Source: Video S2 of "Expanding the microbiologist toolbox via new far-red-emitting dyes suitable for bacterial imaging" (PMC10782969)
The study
The authors test a set of existing and newly made far-red fluorescent dyes (rhodamines and oxazines) as stains for single bacterial cells, in Escherichia coli and Bacillus subtilis, using confocal and super-resolution microscopy.

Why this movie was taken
It tests the use of one new oxazine dye, KK 1905-NHS, in live-cell imaging. B. subtilis cells were grown in LB broth for 48 h at 37°C (death phase, so cells may differ in viability), stained once with 10 µM dye for 1 h, then placed under a thin LB 0.5% agarose layer containing no dye. Three panels show the same field: DIC (transmitted light, left), KK 1905-NHS fluorescence (violet to magenta false colour, middle) and their merge (right). The dye is being tried as a bacterial membrane label; no other fluorescent marker is shown. Confocal microscope, 100× oil objective, deconvolved images. Printed clock runs from 0 to 290 min; the frame interval is not stated. Scale bar 5 µm.

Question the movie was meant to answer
How do individual stained cells behave over time on the nutrient pad, and how are the amount and location of dye signal in each cell related to that behaviour?

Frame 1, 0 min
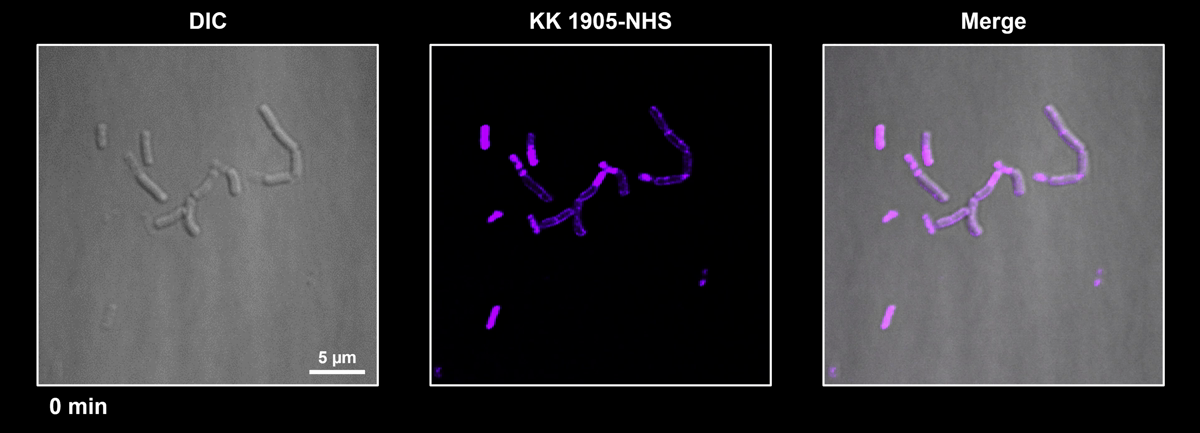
This starved *Bacillus subtilis* population holds cells in at least two physiological states, just as fresh LB reaches them. Each rod is a cytoplasm enclosed by a membrane and a thick peptidoglycan wall. In well-fed *B. subtilis*, the rod lengthens by inserting wall along its sides and divides by building a septum at midcell; daughters stay joined in chains until autolysins cut the shared wall. After 48 h, nutrient exhaustion and autolysis have probably killed or damaged some cells.

Several rods, including most of the long bent chain, carry KK 1905-NHS as a thin, slightly patchy outline with a dim interior, brighter at some poles and at cell junctions where two envelopes meet. Their intact envelopes probably kept the dye at the surface. Other cells are filled with dye, and some of these barely show in DIC, suggesting they have lost dense cytoplasm. Their membranes were probably breached, letting the dye reach internal proteins, since NHS esters react with amines. Filled and outlined cells even adjoin within one chain, so neighbours can differ in state.

One frame cannot establish viability. The test is which cells grow: with no new dye supplied, growing cells should dilute their label, whereas dead cells should neither elongate nor divide.

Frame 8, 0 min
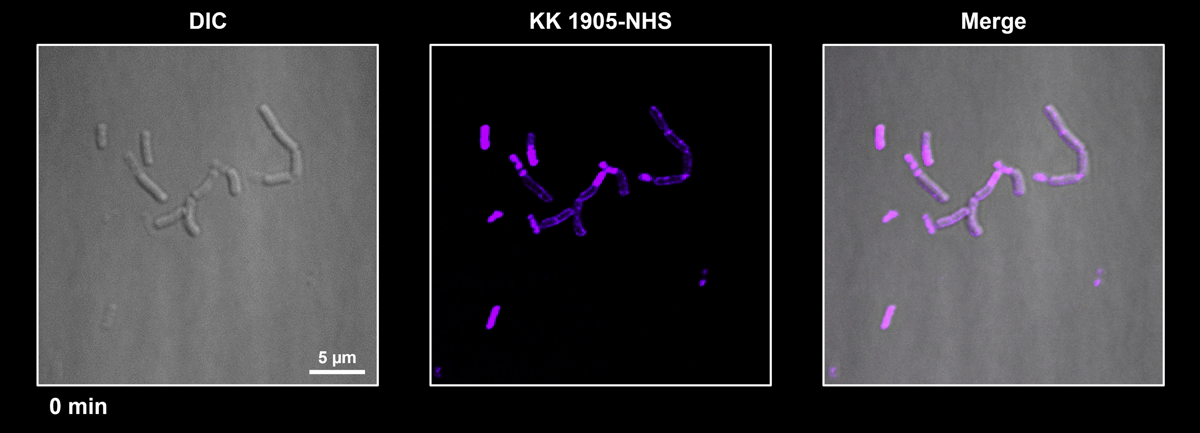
The bacteria have not visibly changed: the printed clock still reads 0 min, so no biological time has passed in which to judge them. No rod has lengthened, formed a new septum or separated from its neighbour, and KK 1905-NHS keeps the same distribution, outlining some cells and filling others. This stillness therefore says nothing about which cells are dead, or about how long survivors need to leave starvation. In other work, stationary-phase *B. subtilis* moved to rich medium passes through a lag, rebuilding ribosomes and metabolism before it elongates, so even viable cells would probably look static at first. The outlined and dye-filled cells remain the starting reference for the growth test.

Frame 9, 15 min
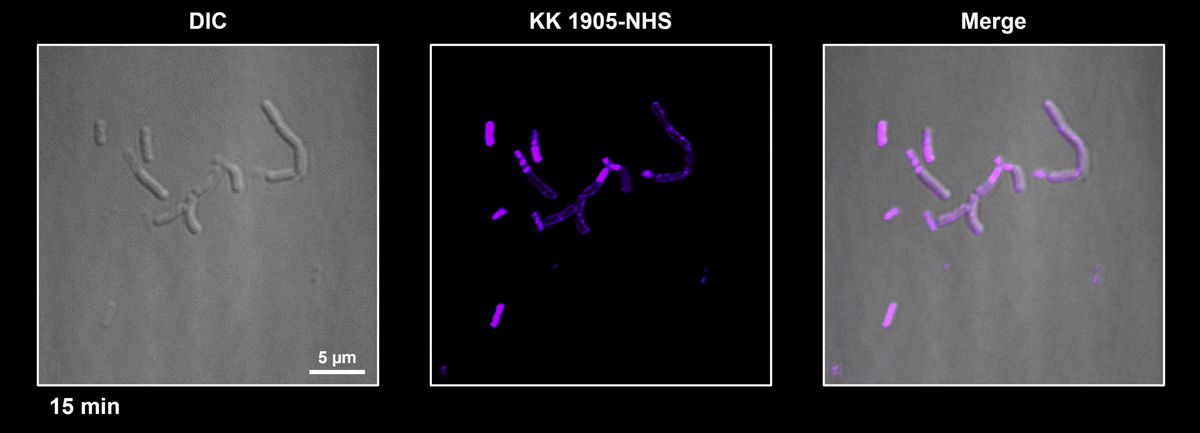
The bacteria show no measurable elongation or completed division in the first 15 min on LB. Outlined and dye-filled rods keep their lengths and chain connections, shifting only slightly, so survivors are probably still in lag, restoring energy metabolism and ribosome synthesis before adding much wall.

KK 1905-NHS also stays where it was: the compact rods remain filled, while several outlined cells, including parts of the long bent chain, look slightly fainter at their edges. Growth cannot yet explain that fading. Slow loss of loosely held dye, bleaching or a small focus change could. Filled cells have neither visibly emptied nor passed their strong signal to outlined neighbours in the same chain. This is consistent with dye bound to cell components and with separate envelopes at the junctions, but it does not yet show which cells are alive.

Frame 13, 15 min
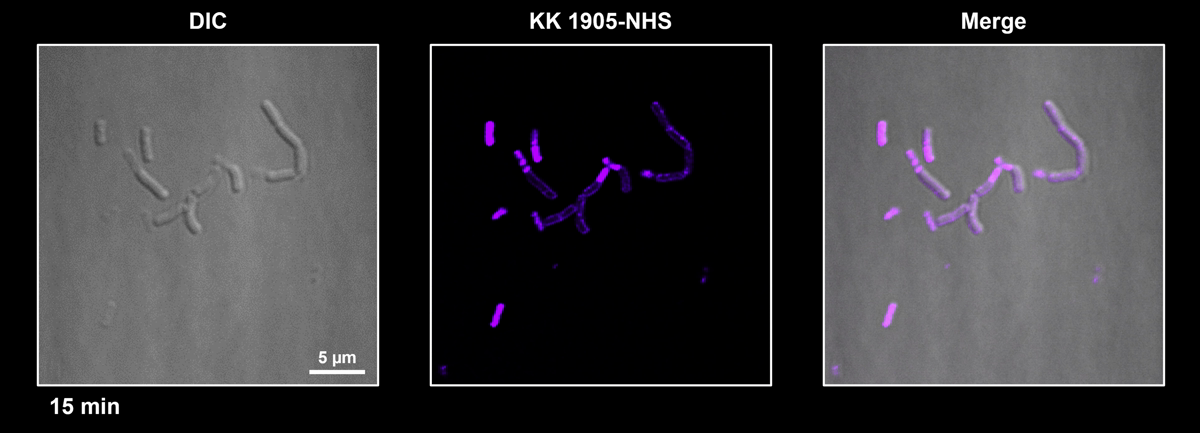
The bacteria are at the same moment of their recovery: the printed clock still reads 15 min, and no rod has lengthened, divided, or come loose from its chain. KK 1905-NHS also keeps its pattern, with thin outlines along the long bent chain and the branched group, and strong filling in the compact rods and in the short cells next to outlined chain members. Because no biological time has passed, this sameness adds nothing to the evidence for lag, and it cannot show that the filled cells are dead or that their dye is firmly bound. The slight fading of outlined cells noted earlier has not progressed here, but that does not help choose between dye loss, bleaching and focus. The growth test still awaits a later time point.

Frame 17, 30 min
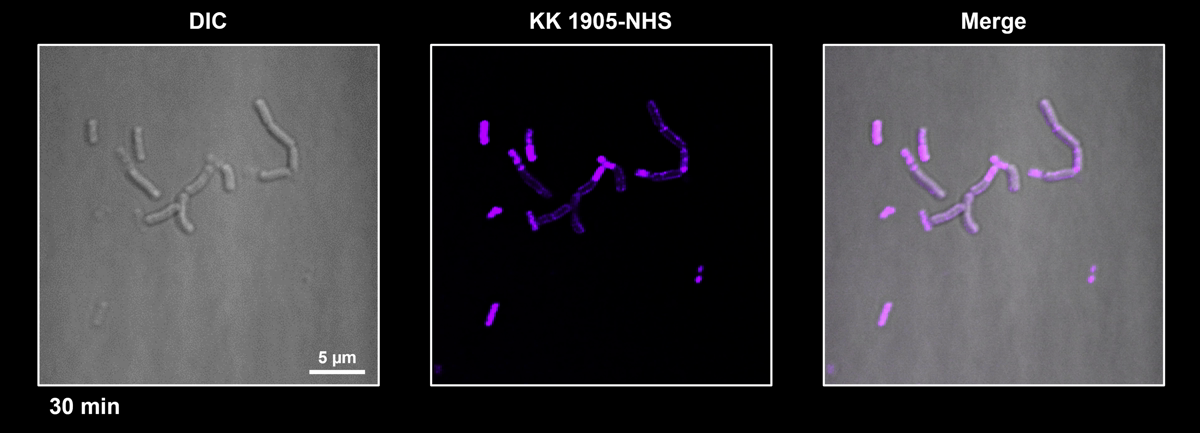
The bacteria still show no measurable growth after 30 min on LB. The outlined rods of the bent chain, the branched group and the lone rod, whose upper pole carries small filled cells, keep their lengths, and no cell has gained a clear new septum. Viable cells are probably still in lag.

One cell may be losing its envelope barrier. In the lower of the two cells forming the chain's bend, KK 1905-NHS signal more than doubles and is strongest at the joint with the horizontal rod, where a dim round body now appears just outside the chain. A breach that lets residual dye inside while membrane material is extruded would fit both; in other work, holes in the *B. subtilis* wall let membrane protrude and the cell then loses integrity [PMC5589764]. Focus has also changed, since two isolated small bodies brighten and parts of the lone rod and branched group blur, so an out-of-focus body is possible. But the chain's other outlined cells do not brighten in step. Filled cells remain strongly labelled beside outlined ones.

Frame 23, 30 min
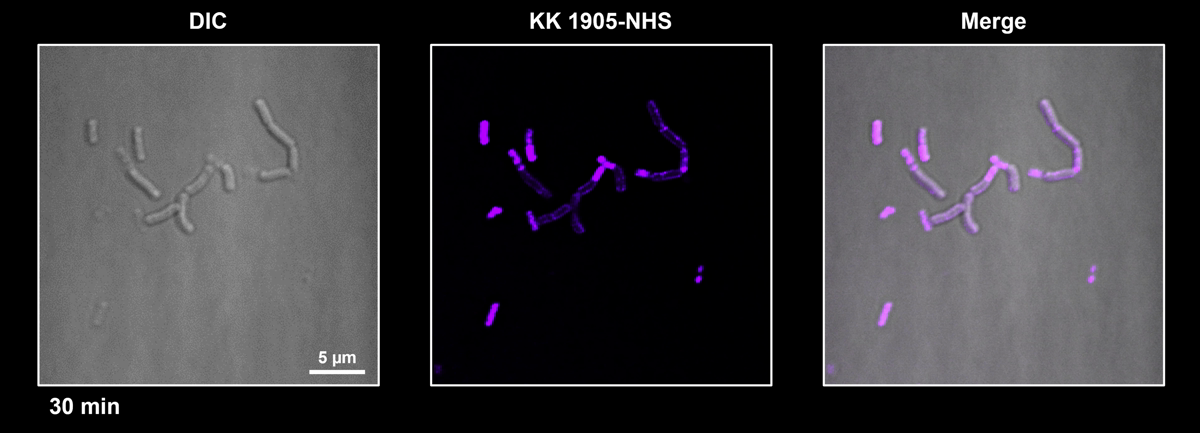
The bacteria have not visibly changed: the clock still reads 30 min, and no rod has lengthened, added a septum or left its chain. The pattern of KK 1905-NHS, outlining some cells and filling others, is also the same, so this moment adds nothing about lag, viability or dye retention.

The branched group does help with the focus question. Its cells near the fork have a blurred, diffuse signal, while the tip of one arm and the neighbouring rods keep crisp double edges. A tilted or slightly raised cell would look like this, so the blur need not mean that dye has entered the cytoplasm. *B. subtilis* rods do not normally branch, so the fork is probably a bent or partly separated chain, or one rod lying against another, rather than a growing side arm.

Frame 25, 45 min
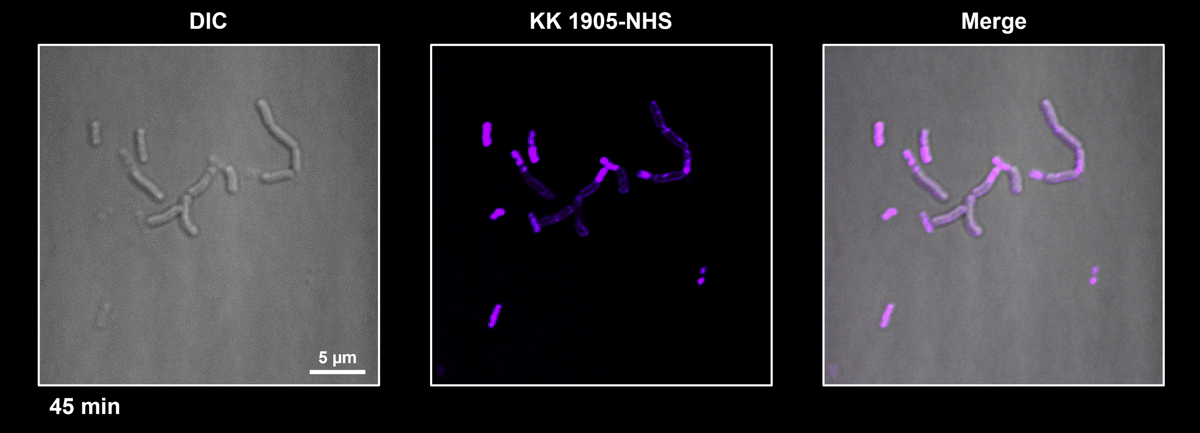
The bacteria still show no clear growth after 45 min on LB. Outlined rods keep their lengths within measurement error, and no division has completed. The lower arm of the branched group may reach slightly farther, but its tip has also come into sharper focus, so this is not yet elongation. Cells still capable of growth probably remain in lag.

The sharper outlines clarify chain structure. In the bent chain, the outlined rod now shows a closed, rounded pole facing its dye-filled end cell. This supports separate membranes between them and could explain how one cell can be breached while its neighbour excludes dye. The arm tip likewise resolves into an edge around a dim interior, supporting defocus rather than dye entry as the cause of its earlier blur.

Several outlined rods and a few filled cells look slightly fainter in KK 1905-NHS. Without elongation, dilution by growth is unlikely; bleaching, dye loss or focus remain possible.

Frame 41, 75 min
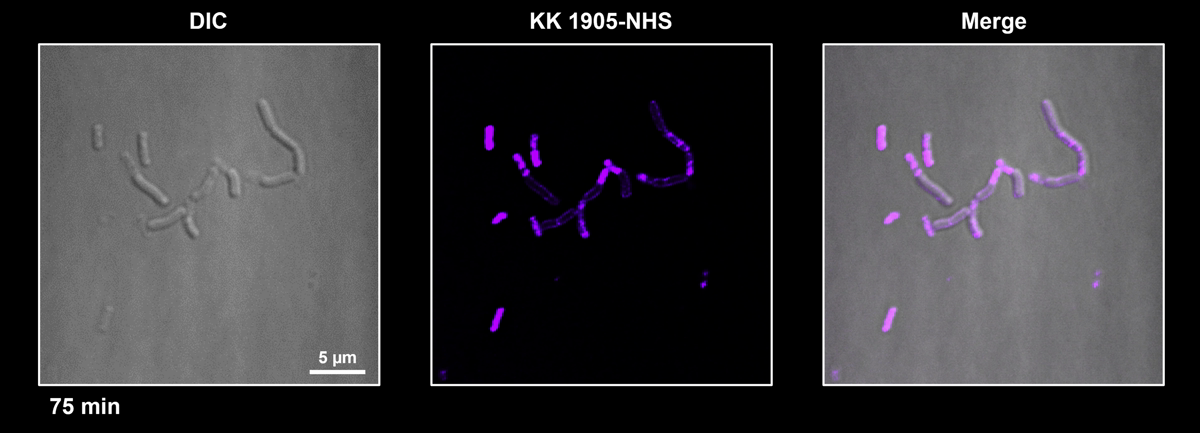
The bacteria still show no clear elongation, new septum or separation after 75 min. Viable cells may still be in lag, but a lag this long leaves open that some outlined rods cannot resume growth, so an outline alone does not prove viability.

Two more outlined cells change state after 60 min. The short lower arm of the branched group and the upper cell of the chain's bend both lose their clean outlines and become brightly spotted with KK 1905-NHS, joining the bend's lower cell. Neighbours in the same chains keep thin outlines, so these cells have probably lost membrane integrity and exposed internal sites to residual dye, though the pad supplies none. The arm's half nearest the fork loses DIC contrast at the same time, which would fit escaping cytoplasm. Focus has shifted too, because the two isolated small bodies dim and the cell above the fork fades in DIC without brightening; whether the spots persist will separate damage from focus. The compact filled cells keep their size and strong label.

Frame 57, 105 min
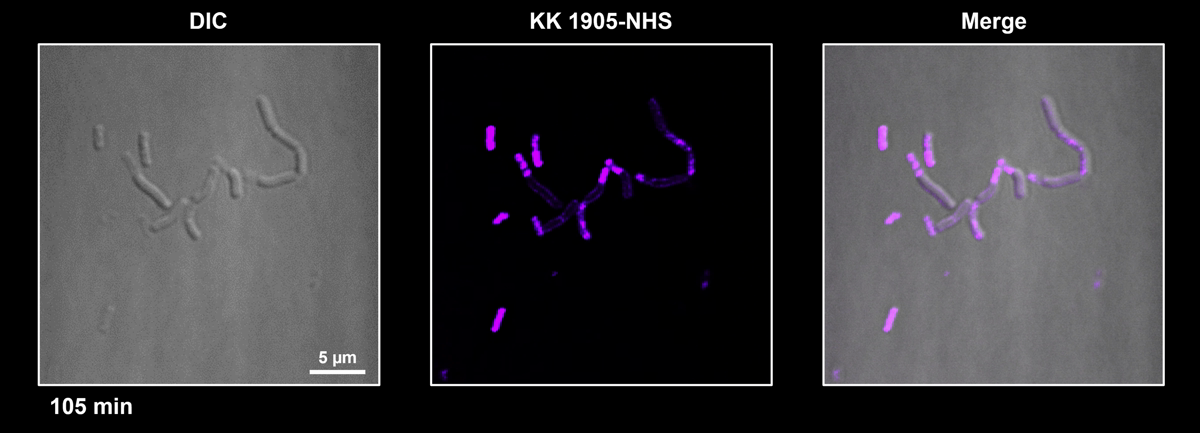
Growth has probably begun in at least one weakly labelled, outlined cell, which would make this the end of its lag. In the longer arm of the branched group, the cell nearest the fork becomes a broader, clearer outline by 90 min. By 105 min its rounded pole reaches past the junction, and the cell is roughly a tenth longer. The separate filled cell lying across its far pole stays almost fixed. Side-wall insertion would produce this lengthening, although the arm has also pivoted, and tilt or focus may add to it. The free end of the lone outlined rod also creeps toward that pole, a smaller change still near the measurement limit. The exposed pole supports separate rods meeting at the fork, not true branching.

The short, spotted arm and compact filled cells show no comparable elongation and keep strong KK 1905-NHS signal. The spots have persisted in the arm and in both cells of the chain's bend, so a passing focal shift now explains them less well; a breached envelope with dye bound inside is more likely.

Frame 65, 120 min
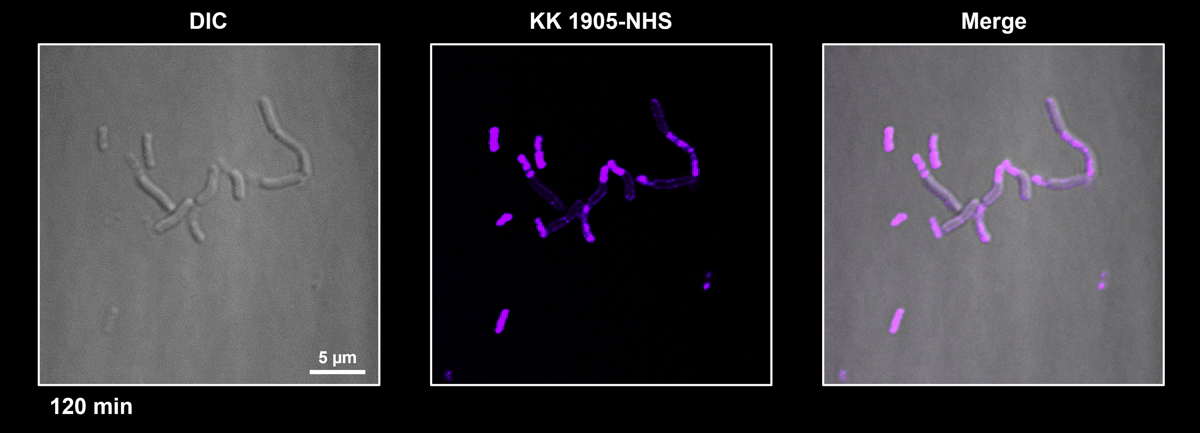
Outlined cells appear to be leaving lag, and elongation is no longer confined to the arm cell. The lone outlined rod lengthens slightly, its free pole now reaching the arm cell's side, and the arm cell again pushes its pole a little past the fork. In the bent chain, the horizontal rod's end now protrudes past the bend. These gains are roughly 5–10%, still partly open to focus and bending effects, and much slower than expected for full-speed growth in LB. Probably wall insertion is restarting while the cells rebuild their biosynthetic capacity.

The outlined cell above the fork regains DIC contrast and crisp edges, so its earlier fading was probably defocus, not cytoplasm loss. Its dye-filled neighbour swings more upright without lengthening, possibly pushed passively by growth beside it.

Compact filled cells, the spotted short arm and the bend's two spotted cells keep their size and strong KK 1905-NHS label. Several growers' outlines also look slightly brighter, so focus or image scaling probably lifts the whole image here. The round body outside the hinge brightens several-fold, more than the outlines do, as if more labelled material were collecting there.

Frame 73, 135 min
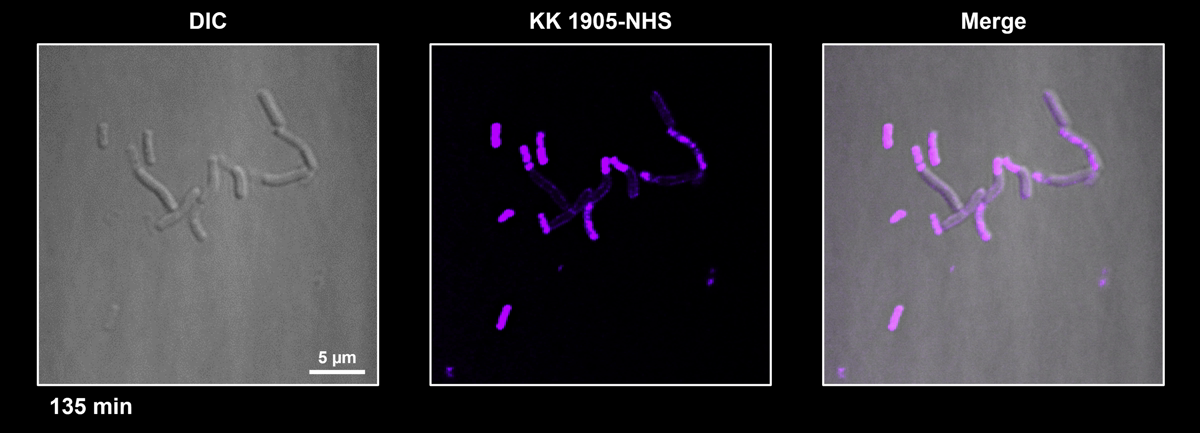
Outlined cells are now clearly growing, so the survivors' lag is over and wall synthesis has gained pace. The lone outlined rod and the arm cell each lengthen by roughly 15–20% in 15 min. The filled cell at the arm cell's far pole stays fixed while the arm cell's weakly labelled near pole slides past the fork and along the next outlined cell. That cell and the short rod on the other side of the dye-filled pair also lengthen, which probably levers the pair into a sharper kink. In the bent chain, the bend moves outward and the top cell meets its spotted neighbour at a sharper joint, consistent with a growing chain buckling at weak links.

The spotted short arm and compact filled cells barely change length. KK 1905-NHS fades along the arm cell and the cell above the fork, but stays strong in non-growing cells. This fits old dye spreading over new envelope, though bleaching may contribute. Beside the hinge of the bent chain, the round body doubles in brightness without moving with the rod, so material is probably gathering outside the chain there. Dye-filled, probably dead cells are apparently carried passively, still attached to living neighbours.

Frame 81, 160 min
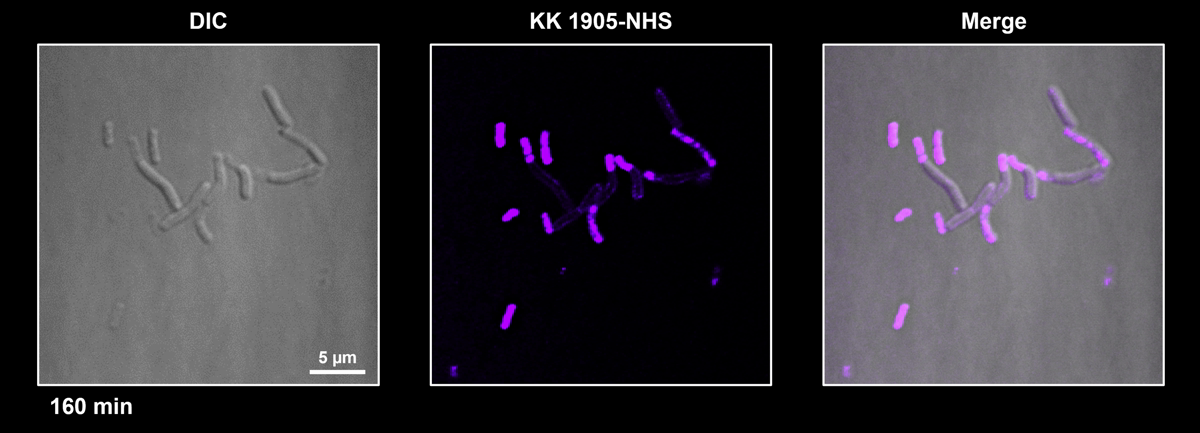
The outlined cells keep elongating and now visibly move the non-growing cells attached to them. The arm cell and the lone rod each gain roughly 10–15% in 25 min, as does the horizontal rod of the bent chain. This is still far below full speed in LB.

The lone rod pushes outward the dye-filled cell at its upper pole as it lengthens. The spotted short arm is also displaced without lengthening. In the bent chain, the two spotted cells are drawn almost into one line at unchanged length, and their joint with the growing horizontal rod sharpens into a hinge, probably because expanding neighbours load the weak septal link. The upper spotted cell now has less DIC contrast than the lower, as expected if it has lost dense contents.

KK 1905-NHS thins to faint, dotted outlines on growing cells but stays intense in passengers, as expected if new envelope dilutes old dye. The round body near the hinge stays in place as the rod's end grows past it, so it is probably no longer firmly attached. No new septum is evident yet.

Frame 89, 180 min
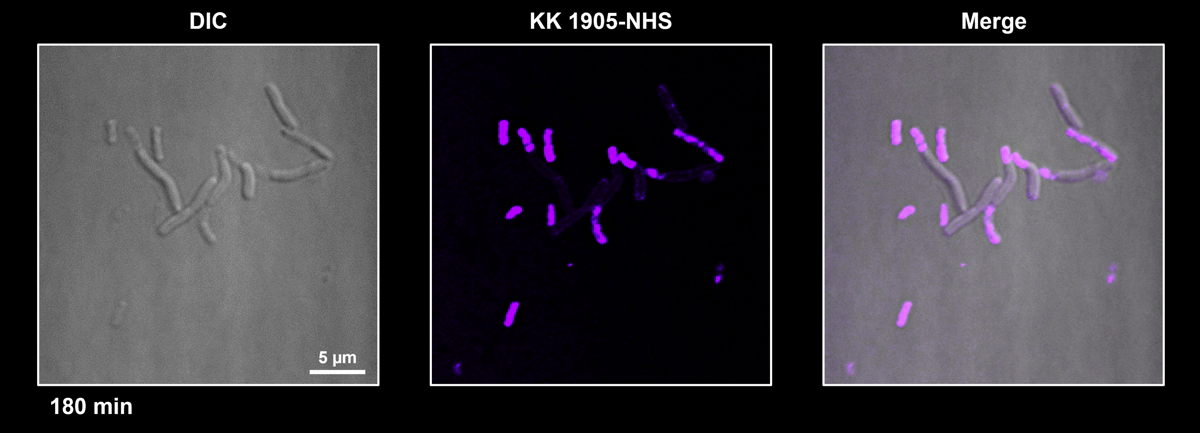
The growing cells are now loosening their joints with the inert ones. The arm cell, about 15% longer after 20 min, extends its faint far pole past the dye-filled cell there, which has turned upright and lies beside it. Their septal link has probably torn or become a hinge, through axial push, perhaps helped by autolysins. The lone rod gains a similar length.

The rod above the fork lengthens slightly and bends more sharply, as expected of a cell growing between obstacles; its kink shows no clear septum. In the bent chain, the horizontal rod pushes its hinge outward, while the top cell's pole slides past its spotted neighbour, which changes little in length. The round body, about 1 µm across, is left behind the rod's advancing tip, consistent with a shed membrane bleb or debris rather than part of the rod.

KK 1905-NHS outlines fade by about a third on several growing cells, more than 15% elongation would explain by dilution alone. Bleaching, dye loss or defocus probably contribute; filled cells still look bright, but their near-saturated display could hide a similar loss.

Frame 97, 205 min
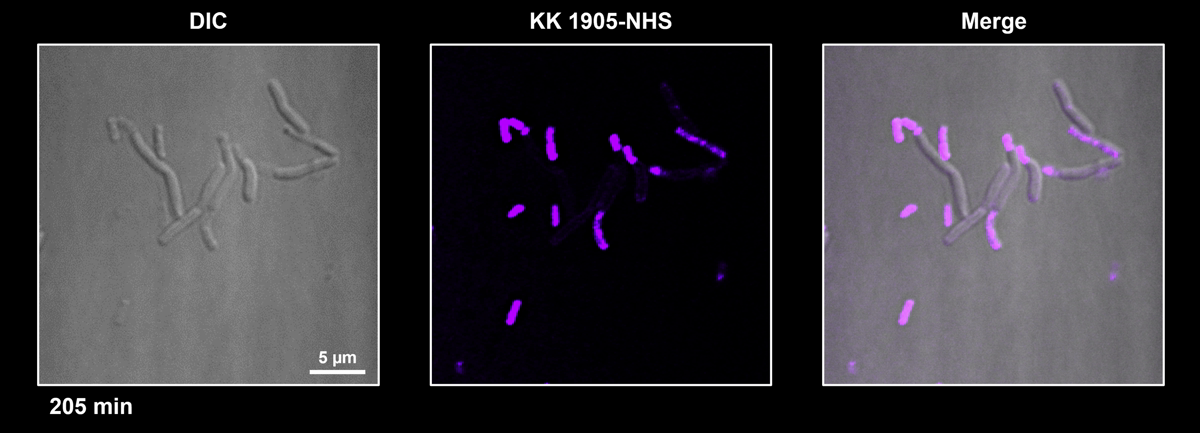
Most growing cells have accelerated, with the lone rod and the arm cell each gaining roughly a quarter or more in 25 min. This probably reflects rebuilt ribosomes and wall-synthesis machinery, although tilt could inflate the estimate. The bent chain's horizontal rod does not share this: it still stands out in DIC but lengthens only by several per cent at most, so its growth has nearly stalled. The arm cell's pole moves nearly 1 µm beyond the upright dye-filled cell, which hardly moves, so their mechanical link is probably broken. The lone rod instead drives its filled passenger outward until it swings over against another filled cell, forming an arch by contact, not growth.

The lone rod's bend has become an offset notch in DIC, with a rounded shoulder below. A new septum with daughters beginning to hinge is likely, but buckling alone could look similar.

KK 1905-NHS is now barely detectable on the lone rod and arm cell, yet still outlines the slower-growing short rod. This strengthens the case for dilution, though the loss still seems too large for dilution alone. Compact filled cells and the spotted arm keep their lengths and strong label.

